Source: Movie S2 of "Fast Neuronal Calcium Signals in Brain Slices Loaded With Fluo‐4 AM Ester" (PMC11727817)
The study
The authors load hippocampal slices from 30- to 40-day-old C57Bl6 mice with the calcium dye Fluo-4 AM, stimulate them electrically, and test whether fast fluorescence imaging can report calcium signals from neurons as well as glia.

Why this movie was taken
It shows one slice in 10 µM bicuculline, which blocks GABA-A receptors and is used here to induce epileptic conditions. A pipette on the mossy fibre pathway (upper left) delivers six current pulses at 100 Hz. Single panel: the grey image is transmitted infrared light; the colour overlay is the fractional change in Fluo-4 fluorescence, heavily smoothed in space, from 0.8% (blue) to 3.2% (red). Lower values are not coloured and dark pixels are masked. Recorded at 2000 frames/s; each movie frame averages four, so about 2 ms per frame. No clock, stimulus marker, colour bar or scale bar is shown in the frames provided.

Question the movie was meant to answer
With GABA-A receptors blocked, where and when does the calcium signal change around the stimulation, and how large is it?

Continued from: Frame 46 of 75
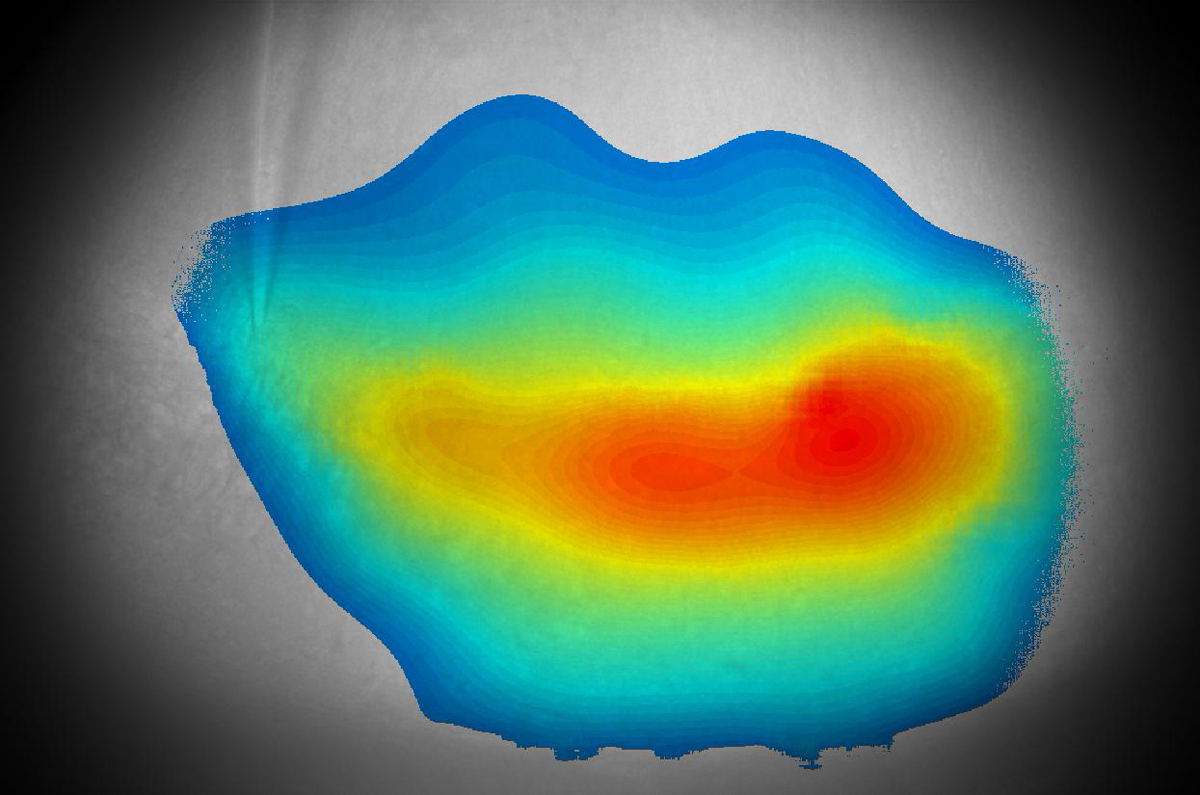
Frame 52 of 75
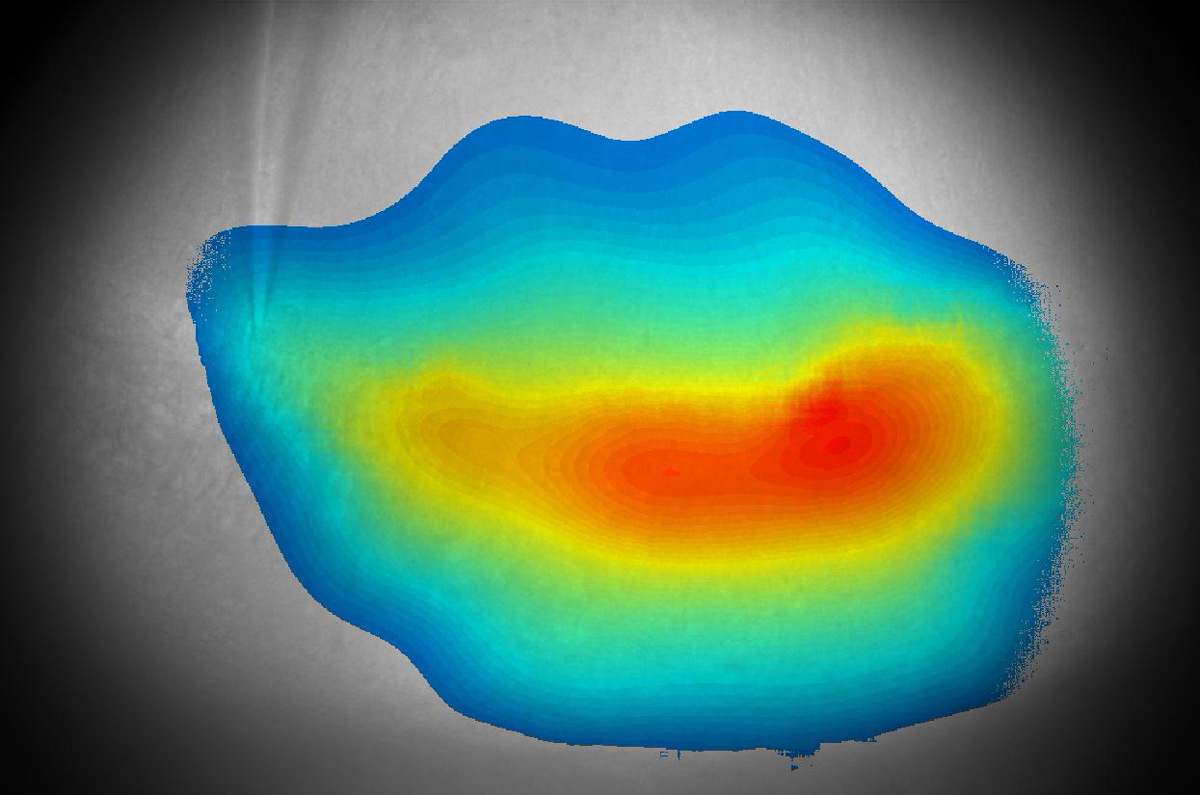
The responding neurons have stopped accumulating calcium, and their signal has settled on a plateau that may just be turning down. Over about 12 ms the distant focus slips from nearly 2.8% to about 2.7%, while the middle focus wavers near 2.6% and ends very slightly lower. These losses barely exceed the flicker between frames, so they mark the end of net gain rather than a clear decay. Entry has probably fallen as firing wanes, while pumps and exchangers clear calcium slowly; residual firing could also hold the signal up.

No shared step appears, although the interval exceeds the 10 ms pulse spacing. Net gain has ended about 50 ms after the signal appeared, which is the length of the pulse train, so the pulses have probably finished. Pipette-side tissue holds near 2.1%, but tissue at the tip loses some signal in the last 6 ms, from about 1.4% to 1.25%. It may be starting to clear first, though it has dipped almost this far before. The pipette-shaft flank holds near its highest level; this window is too short to exclude a delayed glial response.

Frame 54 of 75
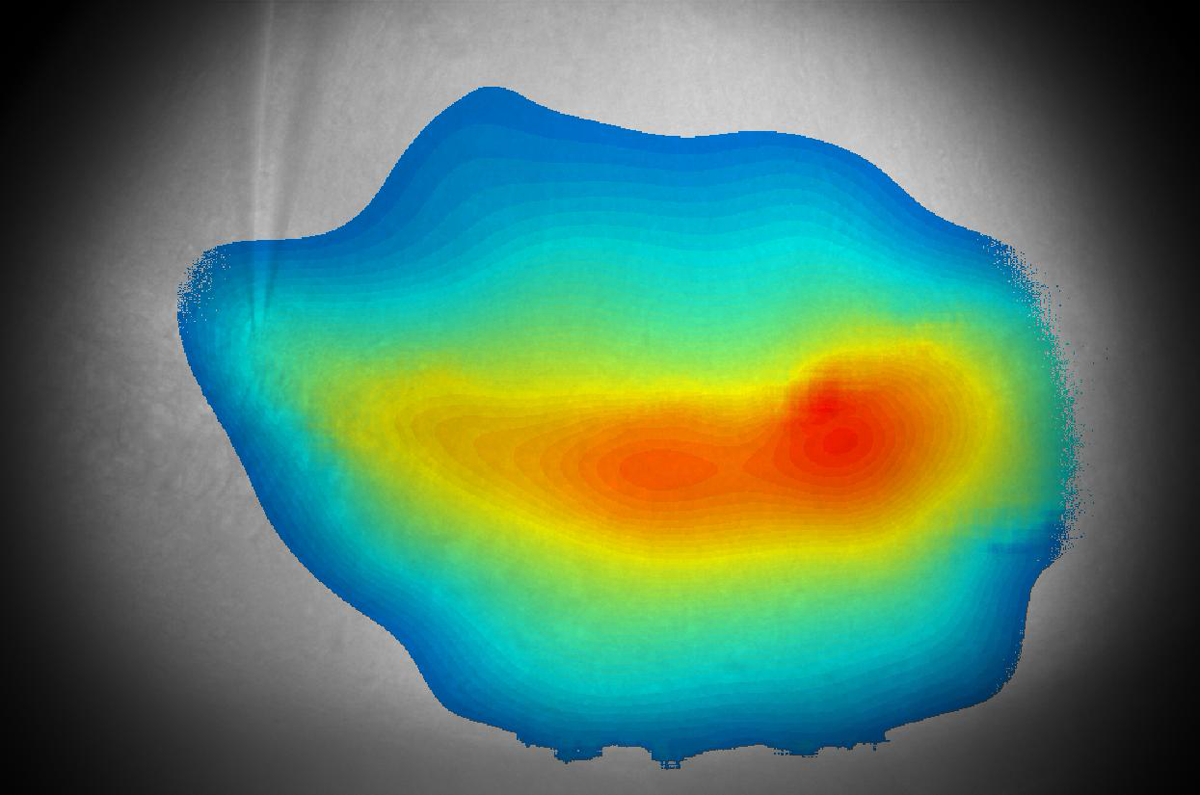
The responding neurons remain on the calcium plateau, now with a slight lean toward decline. Both foci hold for about 2 ms and then dip together in the next 2 ms, the distant one from just over to just under 2.7% and the middle one from about 2.55% to 2.5%, so the bridge between them weakens.

A shared loss is what fading calcium entry would produce once clearance outpaces it. However, losing about 2% of the signal in 2 ms is faster than pumps and exchangers usually manage in dye-loaded neurons, where decay typically takes hundreds of milliseconds. Much of this dip may therefore be flicker, and only a continued fall would establish recovery.

Pipette-side tissue loses very little, without a moving front. The pipette-shaft flank gains slightly while the opposite flank changes little, and both edges waver near threshold, so they show neither clear recruitment nor consistent clearance.

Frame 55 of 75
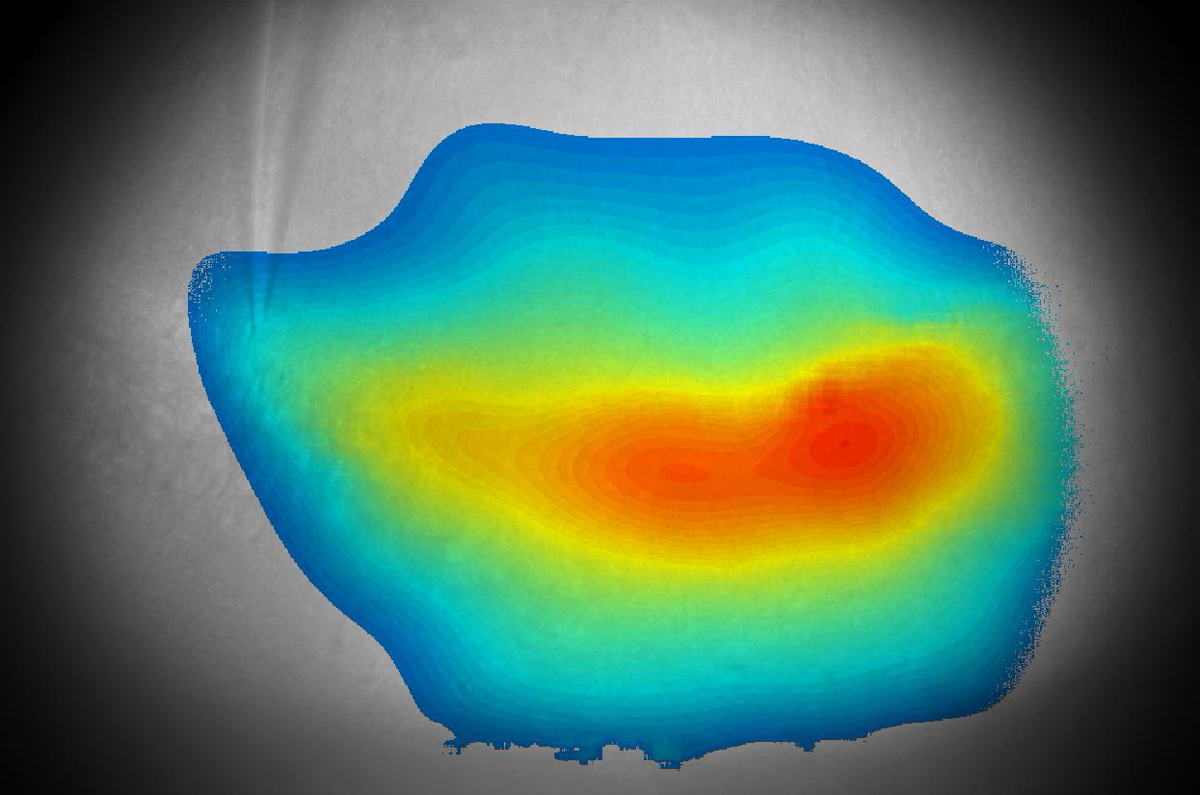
The responding neurons may be starting to clear calcium slightly faster than it enters. Over these 2 ms the distant focus falls again, from just under 2.7% to about 2.6%, while the middle focus merely holds near 2.5% without regaining what it had just lost. The bridge between them looks stronger only because the two foci have moved closer in level. The shared dip in the last note was therefore not reversed, although each step is still within the flicker. A small loss from a signal that stays high while entry fades fits slow removal by pumps and exchangers, with buffers and Fluo-4 itself prolonging the signal and some residual firing perhaps helping to sustain it.

The tissue near the pipette slips slightly, and the edge of the flank beside its shaft draws back although the signal within it is steady. These changes sit in shallow, smoothed gradients, so one frame cannot show that clearance starts near the pipette or that any tissue is newly recruited.

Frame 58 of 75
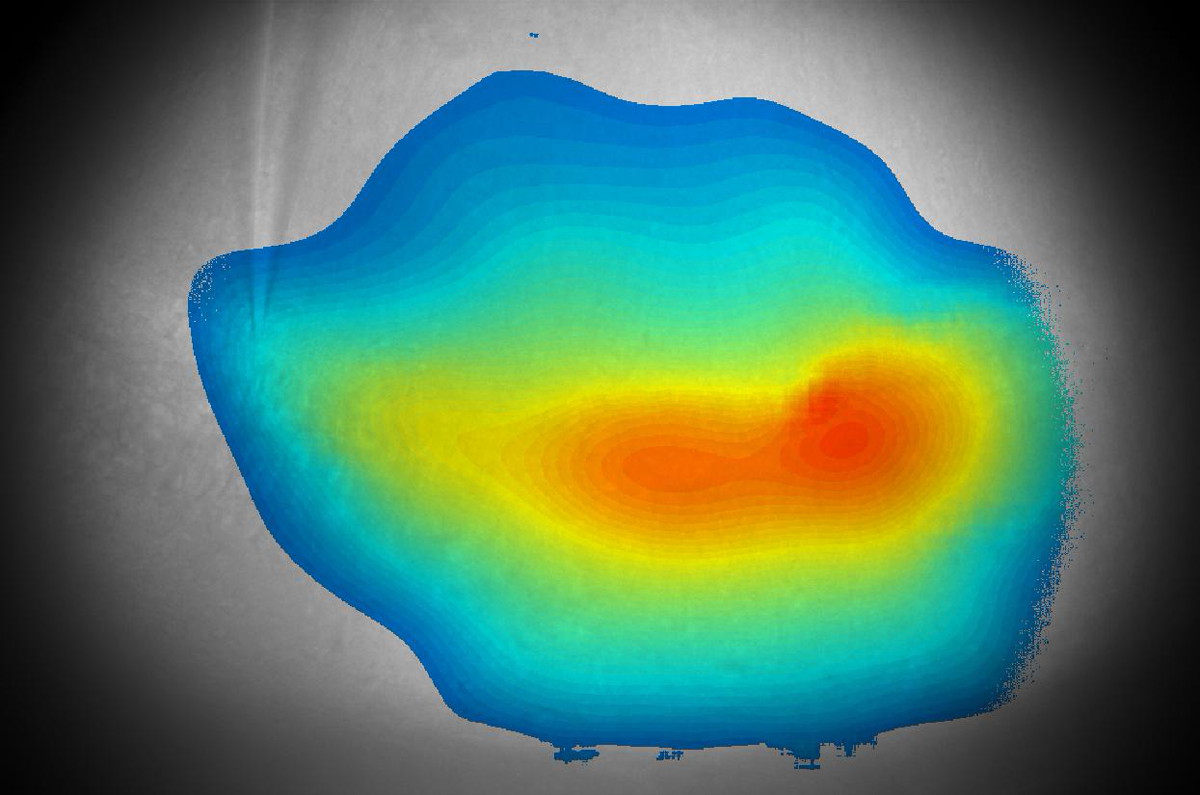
The responding neurons are now probably clearing calcium faster than it enters. Over about 6 ms the distant focus drops from 2.64% to just under 2.6% and then wavers there, while the middle focus slips in the first 2 ms from about 2.5% to 2.45% and stays there. Pipette-side tissue falls from about 2.1% to 2.0%, and the tip also ends slightly lower. A fall of a few percent over 6 ms, continuing the earlier loss, could come from pumps and exchangers working after firing wanes, but it remains close to the flicker.

Meanwhile, the flank on the pipette-shaft side gains slightly, to above 1.2%, and crosses threshold farther out. Dendrites or axons there may still be gaining calcium, or glia may be adding a small, later signal. A slow drift of the baseline could also lift so weak a signal, and smoothed noise can move so shallow an edge. Calcium itself diffuses far too slowly to carry the signal outward this fast, so these opposing changes do not show redistribution from the core.

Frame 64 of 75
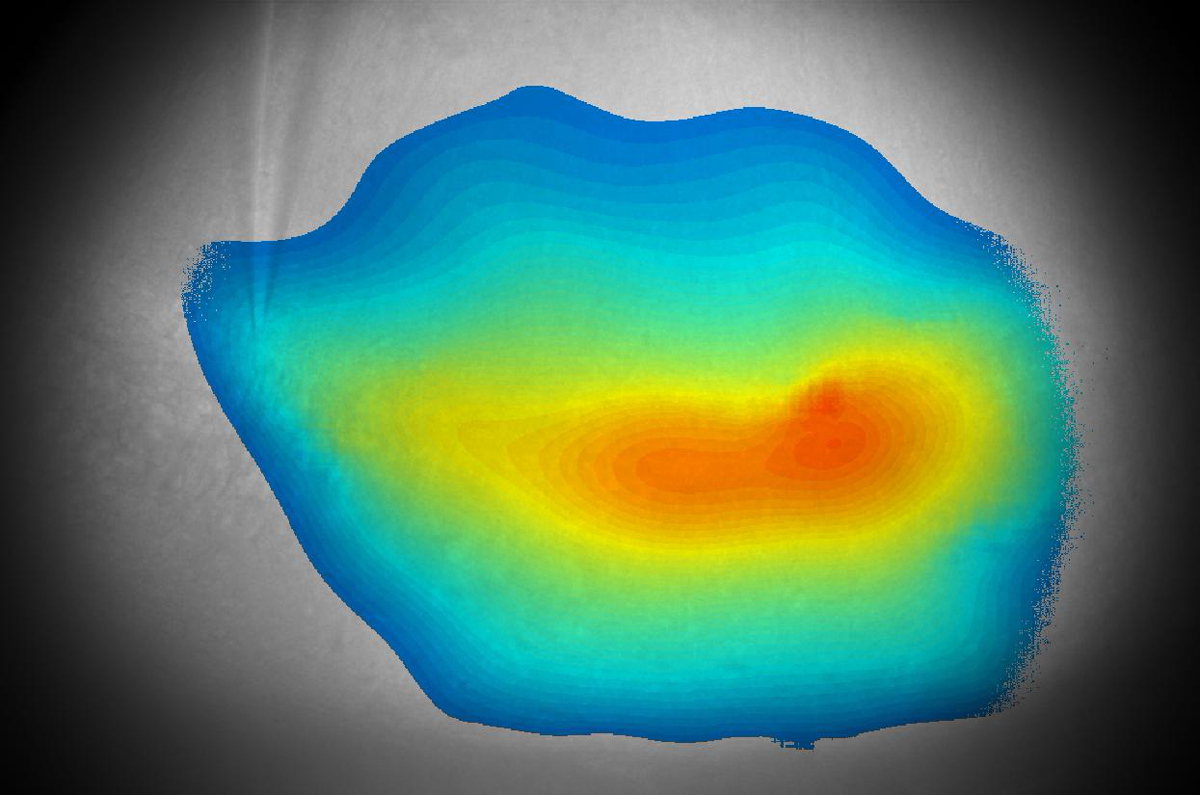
The responding neurons are clearing calcium slightly faster than it enters. Over about 12 ms the distant focus eases from near 2.6% to 2.5%, and the middle focus, after a brief rebound around 4 ms, falls over the next 4 ms and recovers only partly, to about 2.4%. The loss continues that of the preceding frames, which strengthens the case for early recovery. Pumps and exchangers outpacing entry as firing wanes would explain it; dye bleaching could add a little, but the movie cannot separate them.

Most of the signal remains, and the strip keeps its shape, so clearance is slow and roughly shared between the foci, with no sign of a renewed burst. Tissue near the pipette rebounds briefly and ends little changed.

The edge of the pipette-shaft flank retreats, returns and ends slightly narrower, but the signal within that flank stays near 1.2% while the foci fall. Its recent gain has therefore held, whether from slower clearance in dendrites and axons, a late glial contribution or baseline drift.

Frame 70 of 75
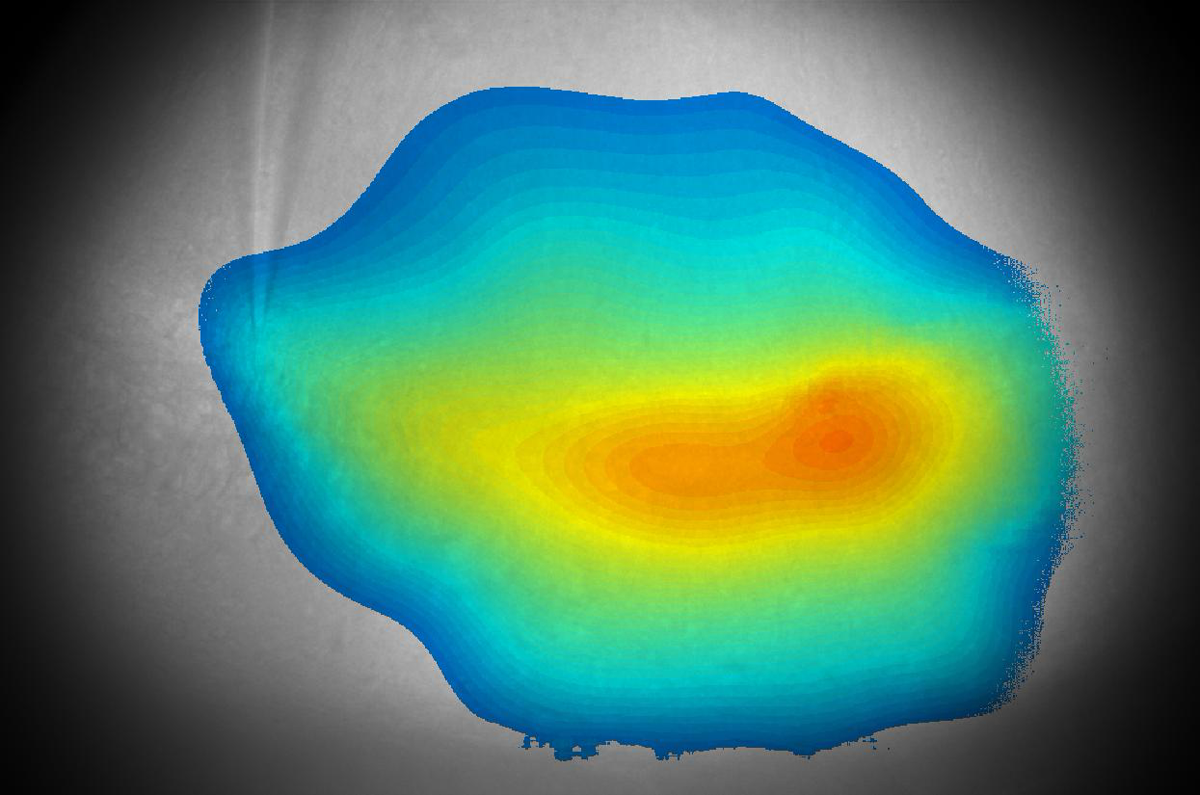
The responding neurons go on clearing calcium faster than it enters. Over about 12 ms the distant focus falls from roughly 2.5% to 2.4% and the middle focus from about 2.4% to 2.3%. Both change little over the first 4 ms, drop together in the next 2 ms, and then waver without regaining their earlier level. That single step is too abrupt for pumps and exchangers alone and probably includes flicker, but the loss since the plateau, roughly an eighth of the peak over some 45 ms, implies decay over a few hundred milliseconds. In other dye-loaded neurons such slow recovery is common, because buffers and Fluo-4 itself hold calcium back from removal; bleaching could contribute.

The two foci fall in parallel and keep their positions, so neither group shows a renewed burst. The pipette-shaft flank does not follow them: it stands near 1.25%, about a tenth above its level when the foci peaked. A later or slower signal in dendrites, axons or glia could produce this, but so could a small baseline drift, and the opposite flank shows no such rise.

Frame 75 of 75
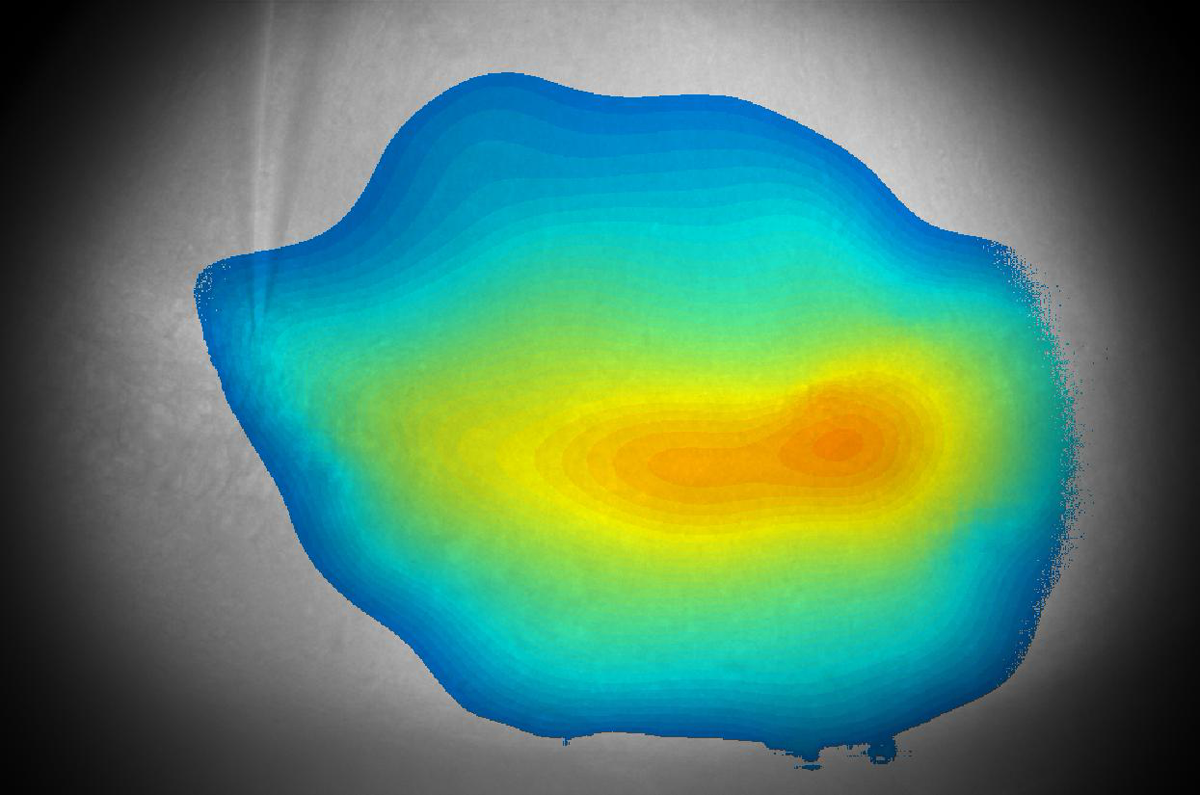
The responding neurons go on clearing calcium slowly, and most of the response is still present when the movie ends. Over about 10 ms the distant focus wavers around 2.4%, then eases to about 2.3%. The middle focus holds near 2.3% for about 8 ms and slips slightly at the end, while the tip falls from about 1.2% to 1.1%. Each step is close to the flicker, but together they continue the decline from the plateau and fit slow removal by pumps and exchangers, with buffers and Fluo-4 prolonging the signal. Neither focus shows a renewed burst.

The visible rise, from 38 ms to about 2.8% at 90 ms, lasted roughly as long as the pulse train. That favours neuronal firing over slow glial release, which this short window could miss. Bicuculline may have helped recruit the distant cells, but without a matched control its contribution stays unproven. The flank on the pipette-shaft side ends near 1.2%, slightly above its level when the foci peaked although they have since lost about 15%, so calcium there is clearing later or still being added, unless baseline drift lifts it.

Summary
Mossy fibres excite CA3 pyramidal cells, which excite one another through recurrent collaterals and drive CA1 through Schaffer collaterals. Bicuculline removes the GABA-A inhibition that normally limits this. No calcium change reached threshold for the first 36 ms. At 38 ms a long strip beyond the pipette crossed threshold within one frame, at about 1.0%, probably as axons fired and glutamate excited pyramidal cells in CA3 and perhaps toward CA1. The rise was steepest at 40–46 ms, reached about 1.9% at 54 ms and 2.4% at 66 ms, and peaked near 2.8% around 90 ms. Two foci kept their positions, so no travelling front was seen. The signal held a plateau until about 105 ms, as entry waned, and fell to about 2.3% by 148 ms. The fall, with a time constant of roughly 300–400 ms if it returns to baseline, fits pumps and exchangers clearing buffered calcium, with possible bleaching. Most of the response remained.

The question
The movie answers this partly. Calcium rose mainly in an elongated strip away from the tip, strongest at the distant focus, about 2.8%; tissue at the tip crossed threshold by about 42 ms and reached only about 1.4%. Frames 1, 20, 34, 46, 55 and 75 show this course. Amplitudes assume that the scale runs from zero to 3.2% and is shown only above its lowest quarter, which all three of the study's movies fit; the peak is then not clipped. Without a stimulus marker, latency from each pulse is unknown. Fast timing favours neurons, but neither cell identity nor bicuculline's contribution is established. In the study's Movie 1, whose drug condition I could not confirm, the response stays mostly around the tip, so distant recruitment is not inevitable.

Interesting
First, the strongest response lies far from the pipette (frames 34–75). Disinhibited CA3 or CA1 cells could amplify it there, axons of stimulated cells could carry part of it, or dye loading and light could differ. In similar recordings, glutamate blockers reduced but did not abolish distant calcium (PMC13167447). The location is clear; the cause is uncertain. Such blockers, paired recordings before and after bicuculline, and resting-fluorescence maps would help.

Second, the pipette-shaft flank gains about a tenth between frames 44–50 and 69–75, while the foci lose 10–15% and the opposite flank stays flat or slips. Dendrites, axons or glia there may clear calcium more slowly or gain it later. The difference is consistent across that flank, but baseline drift could cause it, so confidence in its cause is low. Longer recordings with repeated trials, and neuron- or astrocyte-specific indicators, could test it.

Third, the rise has a weak 10 ms rhythm at the tip, beside it and at the distant focus, though not at the middle focus; it is absent from the distant focus during the decline. The two companion movies step at the same interval near their tips. Volleys therefore probably pace the entry, and the distant steps lag the tip by about 3–4 ms, as axonal conduction and a synapse could produce. Delayed disinhibited bursts, which typically follow 20–100 ms after the afferent response (PMC3884140), explain such pacing less well. Confidence is moderate for pacing and low for the lag. A recorded stimulus marker, field potentials and a changed pulse interval would test both.

